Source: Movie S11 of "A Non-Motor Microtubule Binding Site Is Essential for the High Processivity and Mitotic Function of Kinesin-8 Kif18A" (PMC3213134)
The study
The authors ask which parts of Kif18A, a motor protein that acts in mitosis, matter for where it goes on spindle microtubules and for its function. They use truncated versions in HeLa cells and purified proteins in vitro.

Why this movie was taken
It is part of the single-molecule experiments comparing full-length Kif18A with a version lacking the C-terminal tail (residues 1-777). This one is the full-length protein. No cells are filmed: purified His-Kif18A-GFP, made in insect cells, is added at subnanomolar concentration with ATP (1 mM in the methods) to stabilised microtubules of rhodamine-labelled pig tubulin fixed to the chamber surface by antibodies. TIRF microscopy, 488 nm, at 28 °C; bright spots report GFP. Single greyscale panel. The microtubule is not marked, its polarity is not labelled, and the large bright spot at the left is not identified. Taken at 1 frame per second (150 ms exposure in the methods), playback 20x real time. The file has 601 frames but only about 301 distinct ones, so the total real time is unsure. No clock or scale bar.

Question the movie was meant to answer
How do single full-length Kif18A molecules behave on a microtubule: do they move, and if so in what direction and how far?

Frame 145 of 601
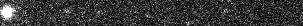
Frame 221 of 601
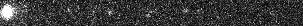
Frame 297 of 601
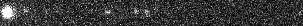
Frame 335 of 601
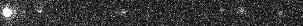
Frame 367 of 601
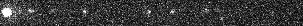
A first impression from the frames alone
A minority of motors stay slow for a long time but remain directed and bound. Frames: one motor keeps about 0.4% of the visible line per image over tens of images until it reaches the bright spot's edge. In sampled frames, another at the far end also advances well below 1% per image. Most walkers cover about 1.0-1.6% on the same track, some through the same stretches. The slow motor is overtaken, so local lattice or buffer conditions do not explain its pace. Inference: the slow motors may be a separate state, such as one damaged head, a tail-engaged motor or an inhibited dimer. The interesting point is that weak stepping and strong attachment can coexist in one full-length molecule.

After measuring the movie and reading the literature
One Kif18A motor walks at one-third speed
On a microtubule where most single Kif18A motors walk at about 200 nm per second, 1 of 21 tracked motors kept walking the same way at about 60 nm per second for nearly three minutes while faster ones passed it, but a second "slow motor" proved to be two short runs with a backward jump, and a separate slow class was not shown.

Untested first: nothing available here can say why a motor is slow, and my test for a separate slow class came out weak. With each track's net speed, two groups fit marginally better than one; once the second slow motor is treated correctly, or left out, one group fits better.

What is seen is one slow Kif18A. Among 21 selected full-length tracks, one is a shallow, continuous line crossing steeper ones. With the scale bars of Fig. 4E, each kept frame is about 2 s and each pixel about 0.10 um, so it walks at 61 nm/s for nearly three minutes, about 10.8 um. A spot was found in 91% of frames, against at most 63% in 302 displaced corridors. It is 3.6 SDs below the 31 faster automatic segments. One bright faster motor certainly passes it, and two faint ones appear to. It is dimmer than 15 of 16 fast tracks over the same stretch, so it is unlikely to be an aggregate. Its pace is not even: it starts faster and nearly stops once.

The second slow motor was misread. It is two runs at about 90 nm/s separated by a 0.6 um backward jump within one frame interval. One molecule may have slipped or rebound; a second motor landing by chance is not excluded (roughly 4% for any motor).

The reader suggested damage, tail engagement or inhibition. The tail is not required for slow, persistent walking: the tail-less movie holds one long line at 110 nm/s against a mean of 299, although its cause may differ. Dimness is no explanation either, since motor 2 has normal brightness and the fastest hand track is dim. A general lattice or buffer effect is argued against by the passing motors; a slow protofilament is not.

The source paper draws both slow lines in Fig. 4E but reports only averages, and Fig. 4F stops at the 5th percentile, near 137 nm/s. Fig. S1 shows that dim traces are the majority. The nearest result I opened is oxidised KIF1A, where a fraction of motors walks slowly but with shorter runs. What remains new is one untreated Kif18A crawling over 10 um, and a possible back-jump.

My best account is one impaired molecule (about 45%), ahead of a slow tail or slow phase of ordinary motors (28%) and a local track effect (15%). It is a real but single event of modest interest. Per-motor speeds behind Fig. 4F, and fresh against aged protein, would decide.

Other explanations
1. Slow tail of one broad distribution, or a long reversible slow phase of a normal motor: about 28%. For: one group fits at least as well once motor 2 is treated correctly; a fast track slows and recovers; tracks at 2.1-2.4 and legs at 1.7-1.8 partly fill the gap. Against: 61 nm/s is about 3.5 SDs low and lasted 87 frames.
2. Local track effect (defect, bound obstacle, slow protofilament, glass side): about 15%. For: motor 1 nearly stops at x about 110, where another spot sat nearly still in kept frames 0-28. Against: fast motors cover the same stretch. Overtaking does not exclude a protofilament effect.
3. Tail-engaged or autoinhibited state: about 7%. For: the tail binds microtubules and slows the motor; partial autoinhibition by the tail is inferred in HURP work. Against: tail-less S12 also has a slow long line, showing that slow walking can occur without the tail, not that the full-length event had the same cause.
4. Aggregate: about 2% for motor 1 (dimmer than 15 of 16). The S12 line (105) is among its brightest but not above all (111), so an aggregate is possible there.
5. Several motors joined into one line: about 3% for motor 1. For motor 2, two motors versus one that slipped or rebound stays open.

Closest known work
Nearest, opened: PMC13196361, oxidised KIF1A: a fraction walks slower, others stick or diffuse. Same: slow yet directed single kinesins. Different: kinesin-3, deliberate oxidation, shortened runs. Left as new: one untreated Kif18A covering over 10 um at one-third speed, and a possible slow-before-and-after back-jump.
PMC3213134 (source, opened): draws the slow lines, reports averages only.
PMC11549086 (opened): HURP slows Kif18A several-fold without needing the tail; needs an added protein.
PMC8044202 (opened): model of Kip3 walking interrupted by slips, citing a weakly bound slip state; related to the back-jump, not to slow walking.
PMC6337737 (opened): Kif18A 1-480 with tau obstacles and neck-linker changes; no slow class in the passages read.
PMC7948976 (opened): KIF3AC dimer walks faster than its slow head predicts, which counts against a simple one-slow-head account.
Stumpff 2011 on Kif18A tethering was not found in the open search.

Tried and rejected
Against the finding: (a) the two-group speed model is preferred only marginally with net speeds and not after motor 2 is split or removed; (b) motor 2 is not one smooth slow walker; (c) dimness does not track slowness: motor 2 has normal brightness and the fastest hand track is dim; (d) motor 1's pace is uneven.
Rejected artefacts: joined short events for motor 1 (displaced and mirrored corridors); drift and repeated kept frames; aggregate for motor 1.
Withdrawn: a brightness doubling after the near-stop, seen in box sums but not in fitted amplitudes; my earlier view that the S12 line is brighter than its neighbours, since one other S12 track is as bright.
Limits: S12 fast short runs are poorly tracked (detection 62-88%), so no S12 slow fraction is given. Near-static spots creeping at 0.04-0.35 px/frame exist and were left out of the moving group; including them would blur the lower edge further. Not possible here: bleaching steps at 2 s sampling; aged versus fresh protein; per-motor data for N=586.

